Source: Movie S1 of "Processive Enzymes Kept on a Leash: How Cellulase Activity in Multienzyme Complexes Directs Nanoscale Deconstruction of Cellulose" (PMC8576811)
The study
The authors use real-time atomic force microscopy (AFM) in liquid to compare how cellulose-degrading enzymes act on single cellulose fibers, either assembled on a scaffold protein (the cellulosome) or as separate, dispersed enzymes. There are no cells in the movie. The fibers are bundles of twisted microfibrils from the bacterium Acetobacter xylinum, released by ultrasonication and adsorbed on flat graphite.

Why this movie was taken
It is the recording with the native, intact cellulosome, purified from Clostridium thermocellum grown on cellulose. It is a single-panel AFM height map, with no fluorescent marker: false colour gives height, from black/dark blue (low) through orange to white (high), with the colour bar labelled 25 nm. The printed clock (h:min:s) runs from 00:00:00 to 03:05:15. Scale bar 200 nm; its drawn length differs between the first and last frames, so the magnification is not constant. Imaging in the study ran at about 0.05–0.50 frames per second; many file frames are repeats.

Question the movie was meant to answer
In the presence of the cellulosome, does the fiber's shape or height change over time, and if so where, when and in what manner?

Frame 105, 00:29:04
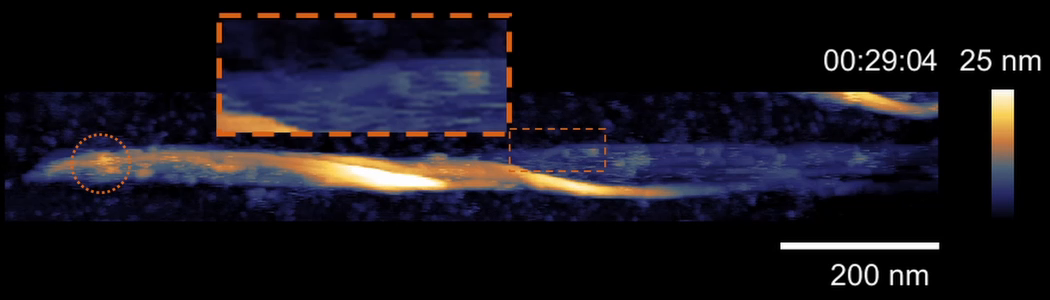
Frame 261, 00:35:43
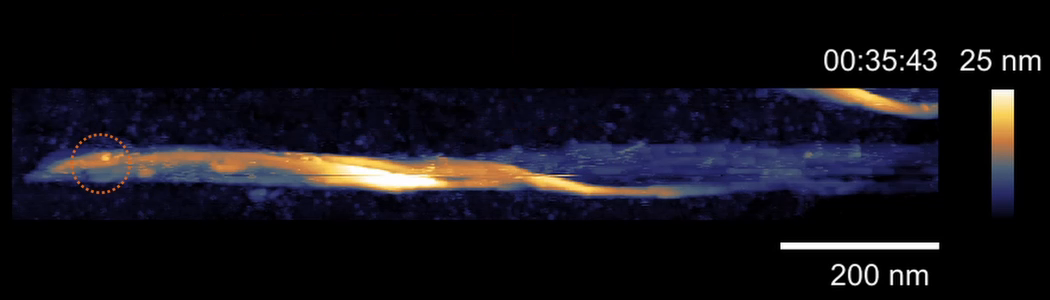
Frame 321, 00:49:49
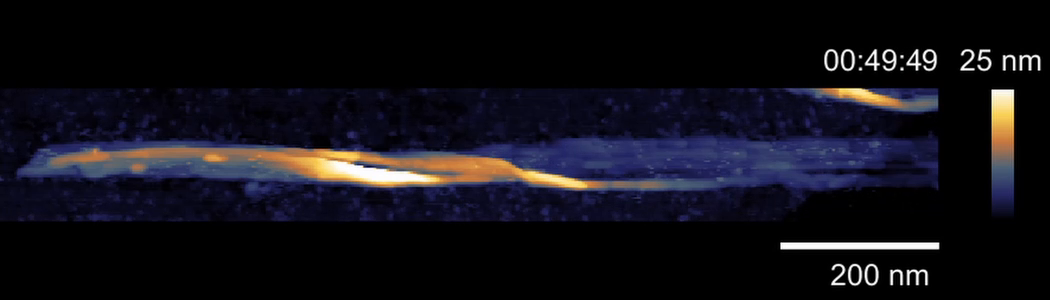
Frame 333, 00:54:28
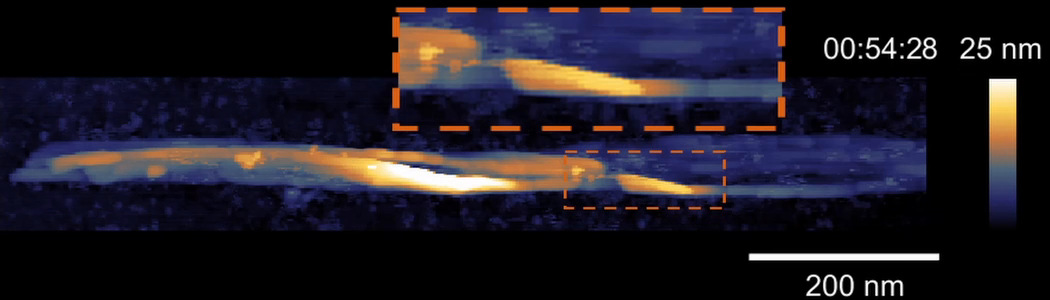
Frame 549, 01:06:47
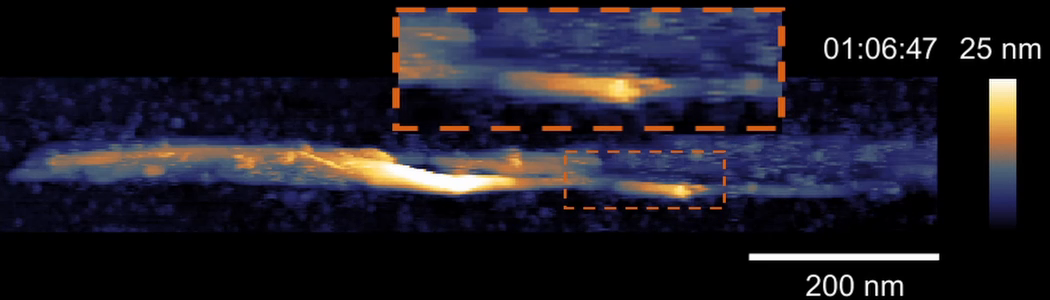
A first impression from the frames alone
The fiber is severed crosswise at a bend instead of being eroded along its length. Seen: bundle and ridge are joined at 00:49:49. By 00:54:28 a narrow transverse gap separates them, while both flanks remain tall and most of the fiber is unchanged. By 00:58:47 the ridge and the facing bundle end are lower. Established: exo-acting cellulases strip chains lengthwise, so a transverse cut through several nanometres of stacked microfibrils needs many chains cut at one place. Inference: a clustered endo/exo complex may work downward at a strained or disordered bend, so that local depth of attack, not surface coverage, fragments the fiber. A bump sits by the cut edge at 00:54:28, but it cannot be shown to have made the cut.

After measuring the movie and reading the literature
Enzyme complex notches a cellulose fiber at its bend
In one recorded fiber, a narrow crosswise notch opens within minutes where the bundle bends while the rest keeps its height; this is the paper's own main example of how the cellulosome cuts fibers.

What could not be tested comes first. No enzyme-free or inactive-enzyme movie is available, one fiber cannot show whether cuts prefer bends, and the notch begins during a 3.5-minute recording gap with a change of zoom. The cause in this single event is therefore inferred.

What is seen is clear. At the bend where the bundle meets an oblique ridge, the crest stands near 17 nm at 00:49:49, 13 nm at 00:53:19 and 8 nm at 00:54:28. Of 72 blocks along the fiber, the three largest drops in those 69 seconds adjoin each other at this junction, and the largest elsewhere is 0.8 nm. The notch widens from 13 to about 23 nm. The left bundle and the flat sheet keep their heights.

Several measurements go against the first reader's wording. The notch floor stays 7-8 nm high, so a full cut is not shown. In the next two minutes the ridge sinks along about 60 nm of its length, so the change is not purely crosswise, and the ridge then regains most of its height by 01:10. Scan-line breaks across it suggest a loosened piece disturbed by the tip. Enzyme-sized bumps lie beside the junction shortly before the notch, but bumps are common along the fiber, junction bumps were clean in only 2 of 20 scans, and one long-lasting bump elsewhere left no notch. The bump therefore identifies nothing.

Local segment loss occurs in 2 of 2 intact-cellulosome movies, and a second, slower one in this fiber. Late local breaks or loss of a raised part also occur in 2 of 4 dispersed-enzyme movies, so a gap alone does not reveal a scaffold. Two of 2 enzyme-free fibers with bends stayed intact in still images, which weakens a tip-only cause. Local enzyme attack on a weak junction, with later help from the tip, remains the best account, about 75%.

This is the paper's own result. Figure 2A frames this junction, the Movie S1 caption names the 54-minute event, and the text describes transverse cuts at defects and deformations. Even the reversible ridge height is plotted in Fig. S15D, though not discussed there. Later papers cover downward digestion by sitting complexes and softer twists and bends. Nothing in the main finding is new.

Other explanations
1. Enzyme weakening with tip removal or rotation as the main cause of the visible gap, about 14%. For: ridge drop and recovery, scan-line breaks; the paper shows tip displacement after cuts in Movie S2. It overlaps the best explanation for the ridge.
2. Tip force alone, about 7%. For: the notch begins across the zoom change. Against: deepening continued at constant settings; 2 of 2 enzyme-free fibers with bends unchanged over 60-90 min.
3. Lengthwise retraction of fibrils from ends hidden at the junction, about 3%. For: internally ending fibrils exist in such fibers. Against: width settles near 20 nm.
4. Display scaling or drift, about 1%: references steady.

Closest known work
Nearest: PMC8576811 (opened; source): same event, fiber and conclusion. Nothing in the main finding is left as new; only a count of cuts against curvature is missing from the parts I read.
PMC10877591 (opened, passages): sitting cellulosomes degrade mainly in the vertical direction and fragment fibers; same mode, not this bend.
PMC13010264 (opened, passages): twists, ends and bends are softer; cellulosomes make nicks, cavities and fragments; no cut-versus-curvature count seen.
PMC9442579 (abstract opening only): transient endo-/exocellulase clusters.
PMC4666858 (abstract opening only): plant fibers break at dislocations; cellulase binding there.

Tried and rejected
First colour map read true black as white in places; redone. One script failed on a missing frame. The saturation count for the tall twist was uninformative. Bumps as a marker of the cut: tested and not specific; frame 301 blobs are partly registration edges and were left out. My first report called the bump order 'right' and the ridge recovery unmentioned; the bump count and Fig. S15D correct both. Rising background as the cause of the ridge recovery: graphite mean stays 0.6-1.1 nm, so no level shift, though sheet roughness rises at times. The fixed line section underestimates the moving ridge.

